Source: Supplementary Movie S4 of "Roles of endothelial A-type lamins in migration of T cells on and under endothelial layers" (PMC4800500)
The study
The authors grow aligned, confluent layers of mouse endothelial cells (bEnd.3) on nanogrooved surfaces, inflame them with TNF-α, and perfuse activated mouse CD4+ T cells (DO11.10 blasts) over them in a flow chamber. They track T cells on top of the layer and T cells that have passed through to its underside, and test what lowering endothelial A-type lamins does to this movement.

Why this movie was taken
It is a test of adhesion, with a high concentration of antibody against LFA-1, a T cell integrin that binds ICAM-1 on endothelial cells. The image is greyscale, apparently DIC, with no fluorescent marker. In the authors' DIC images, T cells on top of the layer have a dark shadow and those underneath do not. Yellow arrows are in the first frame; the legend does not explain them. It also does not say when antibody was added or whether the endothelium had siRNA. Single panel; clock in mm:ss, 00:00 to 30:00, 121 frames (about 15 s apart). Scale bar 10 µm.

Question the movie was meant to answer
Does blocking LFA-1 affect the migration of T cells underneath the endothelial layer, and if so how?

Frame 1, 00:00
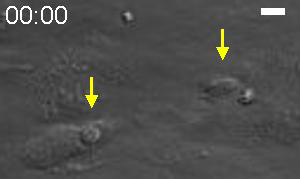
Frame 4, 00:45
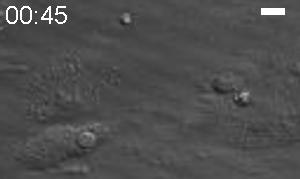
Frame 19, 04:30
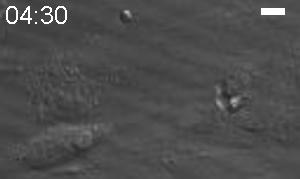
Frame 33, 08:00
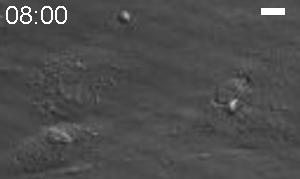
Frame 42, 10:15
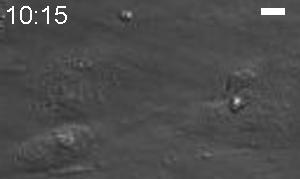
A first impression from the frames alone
The endothelial swelling retreats along the alignment axis, and may account for much of the rounded T cell's net displacement. Seen in the frames: the end of the swelling nearest the elongated T cell lies about 10 µm beyond the rounded T cell at 00:00. It recedes through 04:30, 08:00, 13:30 and 18:00, and by 22:45-30:00 it ends about level with the T cell. Total retreat is roughly 20 µm. The opposite end also seems to shift the same way, by perhaps 10 µm, until it reaches the field edge. The isolated body far from both T cells and the bright streak under the swelling hardly move, so this is not field drift. Inference: an endothelial nucleus or cell body is translocating, or the endothelial cell is retracting. The rounded T cell ends about 13 µm from its start in the same direction, so part of its net travel could be passive carriage. The run out and back between 05:00 and 10:45 is faster than the retreat and reverses, so it stays active. The notes treated loss of relief at 06:00-08:00 only as local relaxation behind the T cell. This matters because T cell displacement under LFA-1 blockade should be measured relative to the endothelial cell it sits under. An alternative is that part of the swelling is the T cell's own spread body being withdrawn.

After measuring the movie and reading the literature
Endothelial bulge retreats; T cell carriage unproven
In one endothelial cell in one movie, an end of a raised bulge drew back by about 10 to 17 micrometres in half an hour, but whether this carried the T cell seen within it is not shown, because their largest movements came at different times.

Three tests the claim needs could not be run: endothelial and T cell labels, a second antibody-treated cell, and an equally long movie without antibody. What follows rests on one swelling in one movie.

The swelling over the rounded T cell looks like the raised central part of an endothelial cell. At about 31 x 17 µm it is longer than labelled nuclei in the sister movies, so it is better called a perinuclear dome than a nucleus (inference).

Its retreat is seen. With the T cell masked, the tip facing the elongated T cell recedes about 11 µm between frames 19 and 71 and about 17 µm by frame 115, by a measure that recovers known shifts in four of five epochs. Tip granules step 9.6 µm the same way while the background stays within 2 px, and relief fades in order from outside in. The size is softer than the direction: lower thresholds give less or later retreat, the earliest frames hit the search limit, and direct granule matching is inconsistent. The other end shifts by some 4-7 µm. The first reader's 20 µm is an upper estimate.

Carriage of the T cell is not shown. In favour, net travel and retreat agree in size (about 11 µm each to frame 71), three of four thresholds give step correlations near 0.5, and from frame 43 to 71 both drift the same way. Against, the T cell ran about 12 µm in frames 19-39 and came back 6 µm by frame 43 without the tip following; the best-controlled threshold gives rho 0.13, another measure -0.03; and after frame 73 the tip recedes while the T cell holds its axial place and moves 5 µm sideways. The fast run was therefore probably its own; a slow carried part remains possible.

The T cell itself also changes. Between frames 72 and 75 its bright contrast rises from 64 to 136 and its shadow from -33 to -52; the isolated body, sampled every six frames, shows no matching jump (21, 31, 26), though neighbour texture sharpens by about 16%. By the paper's DIC rule it may now lie above the layer, or it may only have rounded up. So net displacement to 30:00 may mix two states.

The paper says only that T cells beneath the layer stopped moving. Slow recovery of deformed endothelial cytoplasm and monolayer motion are known. Whether antibody, flow or the T cell caused this retreat is untested. What remains is a modest caution for this cell: measure its travel relative to the cell above it, and check which side of the layer it is on.

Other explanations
1) Endothelial cytoplasm lifted by a T cell relaxing slowly (about 20%). For: same lab reports slow viscoelastic recovery after T cells pass. Against: the tip lies ahead of the T cell and the far end also shifts. Untested: needs interference reflection imaging. 2) Part of the swelling is the T cell's own spread body being withdrawn (about 12%). For: granular tip beside the T cell; one measure of relief drops as T cell contrast jumps. Against: relief persists and recedes after that (frames 79-115). Untested: needs a T cell label. 3) Translocation of the endothelial nucleus alone (about 5%): untested, no nuclear label. 4) Drift, focus or compression only (about 3%). Drift <=2 px. Against my reading: neighbour-patch fine texture rises about 16% across frames 68-74 (3.67 to 4.26), so a small focus change is possible; block noise limits precision.

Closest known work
Nearest: PMC5810271 (passages opened), same lab: T cells crawling under endothelium deform its cytoplasm, which recovers slowly; repeats that anti-LFA-1 stops this crawling; mentions reverse transmigration. Left as new here: only one example of a bulge end receding 10-17 µm over 30 min beside a T cell under LFA-1 antibody, unreported in S4. Others: PMC5543552 (passages opened), brain endothelial monolayers move at ~0.1-0.2 µm/min, no T cells. PMC3179469 (passages opened), endothelial motion at a monolayer edge. PMC8167051 (passages opened), neutrophils under endothelium move fast with limited net displacement. PMC8437435 (abstract only), leukocytes migrate under endothelial junctional protrusions.

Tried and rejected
Relative-background tip threshold (under-read a known 12.6 px shift by 3-9 px). RMS with low thresholds (mostly failed its control). In a check, thresholds 2.5-3.5 gave less or later retreat than 4.0; 4.0 is preferred because it reads known shifts best, but that choice was made after seeing results. DIC integration gave vertical-band artefacts. Neighbour-patch tracking was unreliable (correlation 0.2-0.7). The isolated body was rejected as drift reference. No two searches found a paper on an endothelial bulge carrying a T cell, but searches cover titles and abstracts only.

